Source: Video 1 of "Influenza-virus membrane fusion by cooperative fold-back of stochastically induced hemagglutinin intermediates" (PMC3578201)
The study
The authors image single influenza virions on a supported planar lipid bilayer in a flow cell, lower the pH, and time what individual particles do, comparing haemagglutinin (HA) variants to study how HA drives fusion.

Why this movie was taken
It is the reference recording for virions carrying wild-type X31 HA (other genes from A/Udorn/72) at pH 5.5. No cells are present. Virions are bound to ganglioside GD1a receptors in the bilayer and labelled with the lipophilic dye R18 at a self-quenching concentration; R18 brightens if it is diluted into another membrane. The bilayer also carries fluorescein-labelled streptavidin, whose signal falls as pH drops; how much it contributes to this greyscale view is not stated. Low-pH buffer flows constantly at 0.075 ml/min, 23°C. Single panel, no printed clock or scale bar; the illuminated area is about 160 µm across. The movie runs from the pH drop (t = 0) to 230 s, about 2 s per frame, played at 20× real speed.

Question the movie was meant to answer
After the pH drop, how do the position and brightness of individual virions change over time, and how much does this vary between particles?

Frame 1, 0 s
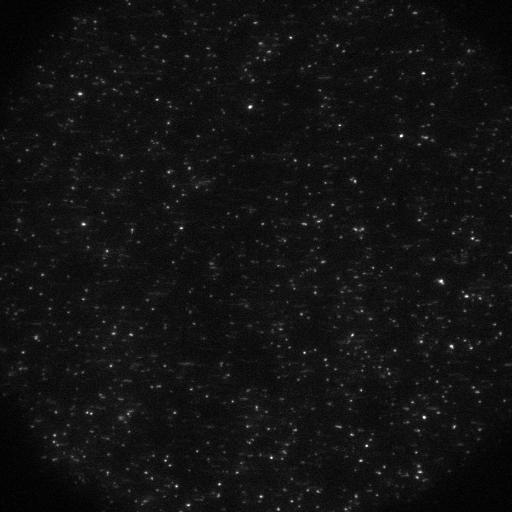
Each point of light is a single influenza virion, or occasionally a small cluster, held on a planar bilayer that stands in for the endosomal membrane. HA does two jobs here. Its head domains grip the sialic acid of GD1a through many weak, reversible bonds, and its stem stores the refolding energy for fusion. From other work, low pH loosens the HA heads and frees the fusion peptide, which inserts into the target membrane. Several neighbouring HAs must then fold back together to pull the two membranes into hemifusion, when the outer lipid leaflets merge. R18 crowded in the viral envelope is self-quenched, so lipid mixing should appear as a sudden flare that spreads and fades into the bilayer. Arrest of a drifting virion would probably report fusion-peptide insertion.

Acid has probably just weakened the receptor grip. Hundreds of virions are docked and apparently unfused, dim and compact with no halo of escaping dye, but many are drawn into short parallel streaks among sharp, round ones, so some slide or roll with the flow while others are held firmly. In the study's companion recordings virions are mostly round and stationary at neutral pH and streak only as the fluorescein signal falls, so the streaks seem to be a response to acid rather than the resting state. The few brightest spots are probably aggregates or heavily labelled particles, since one frame cannot show dequenching. In this type of assay, time zero is set when the external fluorescein signal has almost gone (PMC3295812), so the faint background should hold little of it.

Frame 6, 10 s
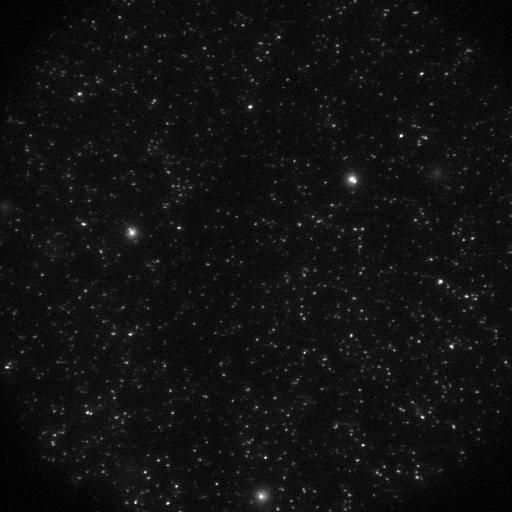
HA is probably starting to grip the bilayer itself: over 10 s most drifting virions come to rest, with streaks giving way gradually to sharp, round points. Fewer than three-fifths of particles kept their place across the first 2 s, and about four-fifths do by 10 s. Flow is constant, so arrest most likely reflects acid-exposed fusion peptides inserting in the target membrane. Restored receptor binding is a weaker explanation, because in the study's companion recordings acid first sets virions moving faster, and those that then arrest stay put when neutral pH returns.

A few virions have gone further and hemifused. Weak flares appear by 4 s and thin into haze over the next few seconds, as expected for R18 diffusing away through the bilayer. Another virion ignites by 8 s and is still brightening at 10 s, when two more blaze with halos and an earlier flare beside them is already fading. Differences in brightness probably reflect dye load, particle size and time since merger.

Hundreds of arrested virions remain dim, so arrest alone is not enough: enough neighbouring HAs must probably insert before they can pull the membranes together.

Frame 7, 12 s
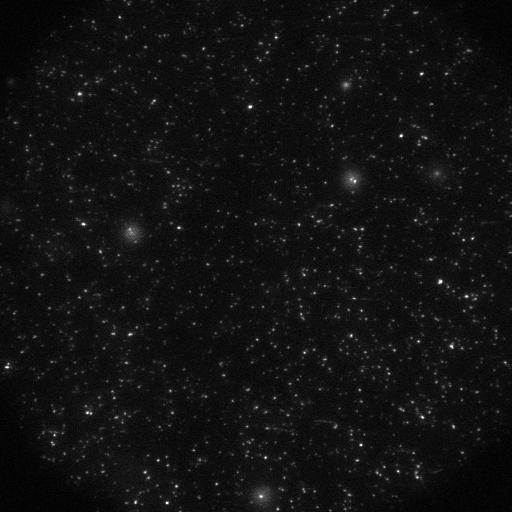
The three virions that flared by 10 s are now emptying dye into the planar membrane, the signature of hemifusion. Each bright core has collapsed into a wider, dimmer halo, visible to roughly 3-4 µm. The halos' widening over 2 s corresponds to diffusion near 0.7 µm²/s, in keeping with a lipid dye moving freely in a fluid supported bilayer. The halos stay round and centred despite the flow, so R18 is entering the membrane rather than washing away.

Sharp points remain inside two halos, one holding a close pair. They may be unfused neighbours, or dye still in the viral envelope, since hemifusion joins only the outer leaflets.

Another virion has hemifused since 10 s, where nothing conspicuous stood before, and already has a small halo. A faint haze near the field's edge may be another. Merger therefore starts within one frame interval, while its timing differs between particles. Hundreds of virions remain compact and dim, and a few still streak, so some are not yet firmly held.

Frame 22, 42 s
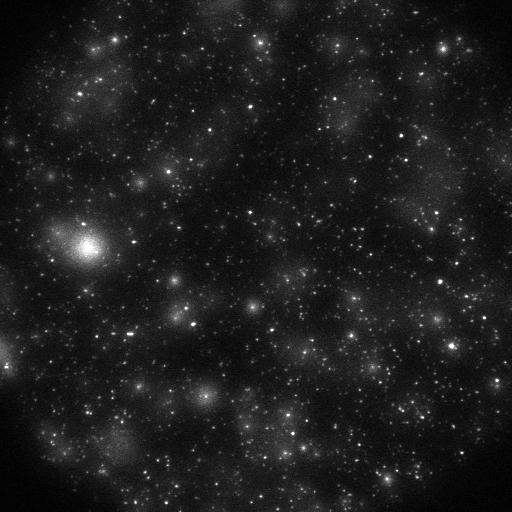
Hemifusion has sped up sharply: a handful of virions had flared by 12 s, but roughly a hundred sites have now released dye, and new halos form at about four per second across the field. Virions docked side by side fire many seconds apart. A lag followed by a rising rate fits a process with several slow steps, probably several neighbouring HAs each having to extend and insert; simulations of this assay favour at least three cooperating HAs (PMC4755761). pH still settling in the flow cell could add delay.

Each event repeats the same course. One virion ignites as a compact point by 36 s and by 42 s has a halo about 5 µm in radius with a sharp point at its centre, probably dye left in the envelope. The 12 s halos have thinned away, while newer ones overlap into broad patches of labelled bilayer.

The brightest site ignites at 24 s, fades by 32 s and reignites by 36 s, so it is probably a cluster whose members hemifuse in turn. Many virions remain compact and unfused, and the streaks have essentially gone, so nearly all are now firmly held.

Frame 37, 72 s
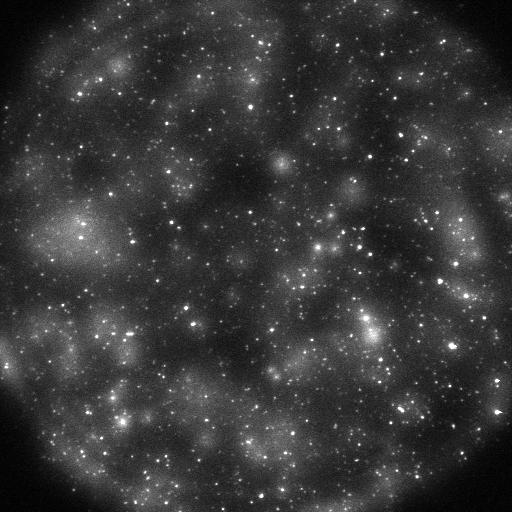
Hemifusion is now running at its fastest so far, with roughly six new halos per second across the field, yet virions sharing the same acid buffer still differ by tens of seconds in when they merge. The rate climbed through the lag and has stopped rising steeply, as expected if each virion waits a chance time for enough neighbouring HAs to insert and refold together. One virion ignites as a sharp point at 64 s, has a halo by 68 s and is broad haze by 72 s: the wait is long, but dye release is quick.

The brightest cluster's dye now covers a patch about 14 µm in radius, fed by another flare at its edge near 54-56 s. That reach fits lipid diffusion of roughly 0.5-1 µm²/s over several tens of seconds. Overlapping halos raise the bilayer background; acid would dim fluorescein, so this is mostly R18.

Some bright points stay compact, and a few new ones appear near 52-56 s and persist without halos. These may be virions newly captured from the flow, or particles brightening without releasing dye. Dim points look fewer, though haze also hides them.

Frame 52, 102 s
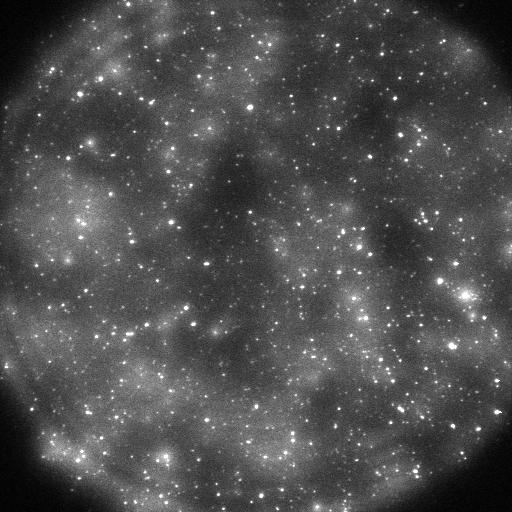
Virions are still hemifusing one by one at nearly the pace seen around 72 s, and some late ones had been docked all along. One, already a compact point at 72 s, blazes by 96 s and by 102 s has become a residual point inside a haze. Another long-held bright point, or a virion touching it, ignites at about 98 s and is still flaring at 102 s. Firm attachment therefore precedes merger by tens of seconds here, probably the wait for enough adjacent HAs to insert and refold, whereas dye release stays quick: a flare present at 92 s is diffuse by 96 s.

R18 from many virions now merges into a nearly continuous haze. The largest patch has reached roughly 18 µm in radius, consistent with continued lipid diffusion. Darker gaps persist where little dye has been released or arrived; the central one is about half as bright as the surrounding bilayer.

The very brightest flares are somewhat rarer than around 72 s, but halos of ordinary strength form almost as often, so the pool of virions still able to fire is not yet visibly running out. Many compact particles, including some of the brightest, still show no dye release.

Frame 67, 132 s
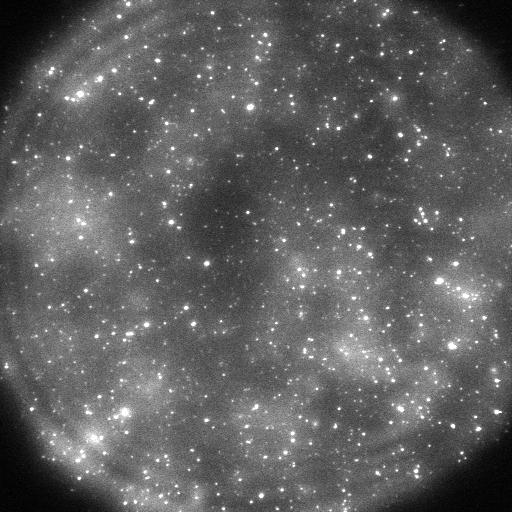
The pace of hemifusion is now falling, to about three new halos per second across the field, roughly half its earlier maximum. That is expected as virions that can merge are used up. Long-docked virions nevertheless still cross over more than 100 s after the pH drop, so the wait for enough neighbouring HAs to insert and refold together has a long tail. Two docked particles about 9 µm apart show this. One was already flaring at 102 s and is far brighter by 106 s, when the other has fired too. At that distance they share no HA contacts, so the near-coincidence is probably chance.

A close pair of compact points, in place since at least 102 s, starts to brighten by 112 s, blazes at 114-116 s and has dimmed inside haze by 122 s, leaving bright points behind. The brighter of the two particles 9 µm apart stays intense for about 10 s, probably because several clustered virions release dye in turn or its R18 load is large.

Dark gaps in the bilayer are softening as R18 spreads. Several of the brightest compact particles remain without halos; their HAs may have refolded unproductively, or they may hold leftover dye from earlier merger.

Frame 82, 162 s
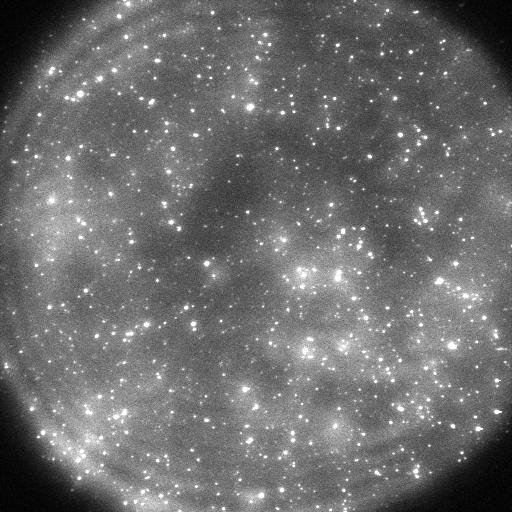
Hemifusion continues more than two and a half minutes into acid, but at roughly half its maximum pace, so slow-firing virions remain while the pool still able to merge shrinks. One virion stays compact from 132 to 146 s, ignites at 148 s, peaks near 152 s, and by 162 s is a small point within a haze about 7 µm in radius. Its HAs probably needed all that time to recruit enough inserted neighbours.

Once the leaflets join, dye leaves quickly: another virion flares at 136 s and is diffuse by 142 s. A tight group of particles lasts longer, brightening at 148 s, blazing through 156 s, then resolving into separate points in shared haze, probably because several members release R18 in turn. A site about 11 µm away flares at 136 s and again by 162 s, again suggesting more than one virion.

Spreading R18 is filling the dark gaps: the central one has risen from about half to about three-fifths of the typical bilayer signal. Many bright particles remain compact, and some may be virions that have already released dye and kept part of it.

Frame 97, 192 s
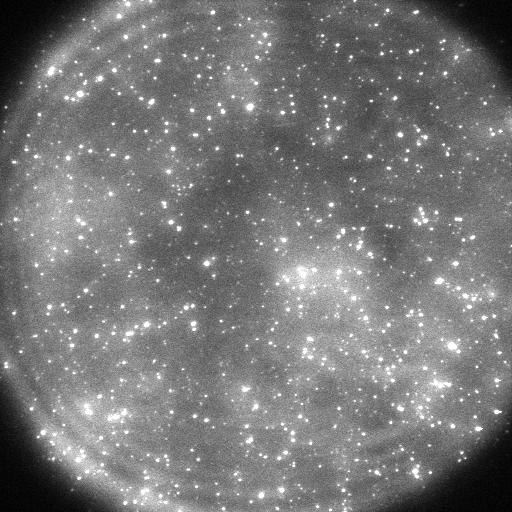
Hemifusion remains asynchronous more than three minutes into acid, at about two new halos per second or a third of its maximum, so HA at each contact still seems to reach its productive step independently. The site that was flaring at 162 s peaks at 168 s and is mostly haze by 182 s, leaving small points. The group about 11 µm away, which blazed around 148-156 s, reignites at 184-188 s, strengthening the idea that clustered virions release R18 in turn.

Two neighbours a few µm apart make the timing spread plain. One flares at 176 s and has faded by 182 s, while the other stays bright and compact because it had already released dye at 112-118 s. Bulk acid is nearly identical for both, so the gap of about a minute between their mergers probably lies in HA engagement at each contact. It also shows that a bright compact point can be a virion or cluster that has already hemifused and kept some R18.

Several new compact points persist without halos, and a streak at 162-168 s shows that a particle is still moving. Some new points are therefore probably late captures, whose acid exposure may differ from that of virions docked at t = 0. Diffusing R18 is filling the central dark gap.

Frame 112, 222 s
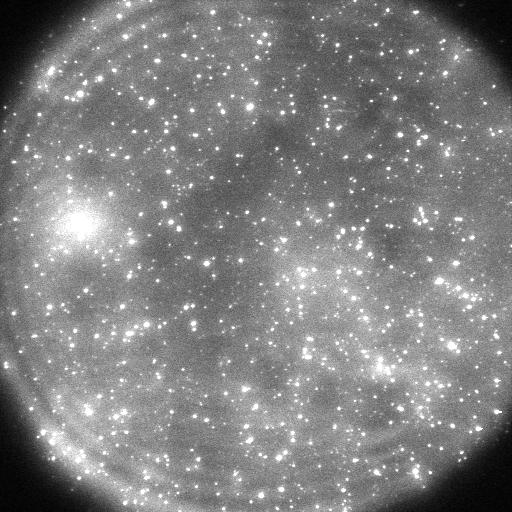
Hemifusion is still starting afresh beyond 200 s, though at less than a third of its fastest pace, and its largest release of dye in this interval comes very late. A close pair of docked points ignites at 194 s, and R18 blazes across about 6 µm by 196 s. The brighter of the two had been in place since 0 s, so a contact can sit in acid for more than three minutes before its main release; a neighbour about 3 µm away flared near 54 s. The core stays intense, saturating the camera, to about 220 s while dye reaches roughly 15 µm outward, as expected for lipid diffusion over 26 s. Such sustained release probably needs a large reservoir, such as an aggregate whose members merge in turn.

Ordinary events remain brief: one compact particle brightens at 202 s, becomes haze by 208 s and fades by 212 s. The cluster active at 188-192 s subsides into points within haze, while another site is flaring at 222 s.

Many compact particles still show no visible release, so 222 s does not exhaust the spread in HA's productive engagement, though late captures and leftover dye blur the count. The central gap is still dimmer than its surroundings, but R18 has raised it to about three-quarters of the typical bilayer signal.

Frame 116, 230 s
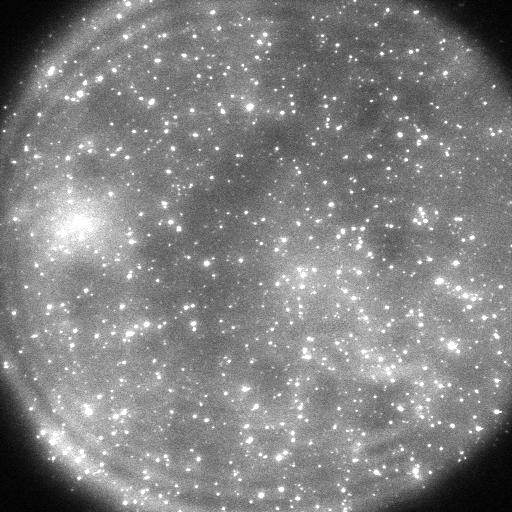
At the end of the recording, HA is still driving a few virions into hemifusion, but most of the change here is lipid relaxing after earlier mergers. The large aggregate's core dims and shrinks from 222 to 230 s while its broad halo persists, so R18 is now diffusing away faster than the aggregate supplies it. The cluster flaring at 222 s breaks up into compact points in haze by about 228 s.

Most new events are weak. Some 30 µm from the aggregate, a blurred flare appears at 224 s and is diffuse by 226 s, and small glows arise beside two docked groups at 224-230 s. These are probably virions with a small dye load.

A faint streak moves about 5 µm/s across the bilayer, so a particle is still being carried, probably a late arrival not yet gripped.

Merger times therefore run from about 4 s to beyond 220 s. Many compact particles never visibly release dye; in a closely related assay only about half of dye-labelled virions gave a dequenching signal (PMC3150058). The brightest remaining points sit at sites of earlier release far more often than chance, so many of them are probably spent envelopes still holding R18. R18 cannot show whether fusion pores opened.

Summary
Influenza HA holds each virion on GD1a receptors and, from other work, is triggered by acid to insert fusion peptides and fold back, pulling the two membranes together. At 0 s, hundreds of docked virions are dim and compact, and many drift with the flow, probably because acid has just loosened the receptor grip: companion recordings show virions speeding up as pH falls. By about 10 s most drifting virions have stopped, most likely because inserted fusion peptides hold them to the bilayer. Weak hemifusion flares begin by 4 s, reach roughly a hundred sites by 42 s, peak at about six new halos per second between about 40 and 100 s, then decline to about a quarter of that by 220 s. Each ordinary event is quick: a virion ignites, dequenched R18 spreads through the bilayer at roughly 0.5-1 µm²/s, and a small point often remains in fading haze. Clusters release dye for longer, probably as members merge in turn; the largest late release starts at 194 s beside a particle docked since 0 s. Haze from many mergers is nearly continuous by 102 s, and slowly fills a central dark gap. Many compact particles never visibly release dye.

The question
Virions first lose mobility, mostly within 10 s, then stay fixed; most compact particles seen at 42 s are still in place at 230 s. Their brightness changes later as a brief flare and outward spread, at times ranging from about 4 s to beyond 220 s, with half of the detected flares by about 90 s. Even neighbours a few µm apart can differ by a minute. The movie answers clearly that arrest precedes hemifusion for many particles and that the wait varies widely (0-10 s, 42 s, 72-162 s, 222 s). The waits rise to a broad peak and then tail off, as expected for several slow steps rather than one; the exact shape is less certain, because clusters, repeated flares and late arrivals blur the count. The movie does not show HA insertion, the number of HAs needed, or pore opening; those remain inferences.

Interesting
1. Compact points grow brighter overall; those at 192-230 s are more prominent than at 42 s. Most occupy places already filled by 42 s, and about half of the brightest sit where a halo was released earlier, far above chance, so residual dequenched R18 in hemifused envelopes probably explains many of them. Late captures and dye uptake from the bilayer could explain others. I am confident of the pattern, moderately so of the cause. Stopping the virus supply, tracking each particle and adding a second content dye would separate these.

2. Clustered particles re-ignite, and the late aggregate releases dye for over 25 s. Members may merge independently, or one merger may help its neighbours. Sites 5-10 µm apart fire no closer in time than shuffled times would; those 2.5-5 µm apart show a slight excess, which double-counted flares could produce. Independent merger is my moderate-confidence guess. Electron microscopy of the same sites with faster imaging would test it.

3. The central gap lags behind its surroundings, rising from about half to about three-quarters of the typical bilayer signal between 72 and 230 s. Its core holds few virions and released almost no dye of its own, and its steady filling argues against a complete barrier in the bilayer. My confidence is moderate. Photobleaching recovery inside and across the gap would test for slowed diffusion.

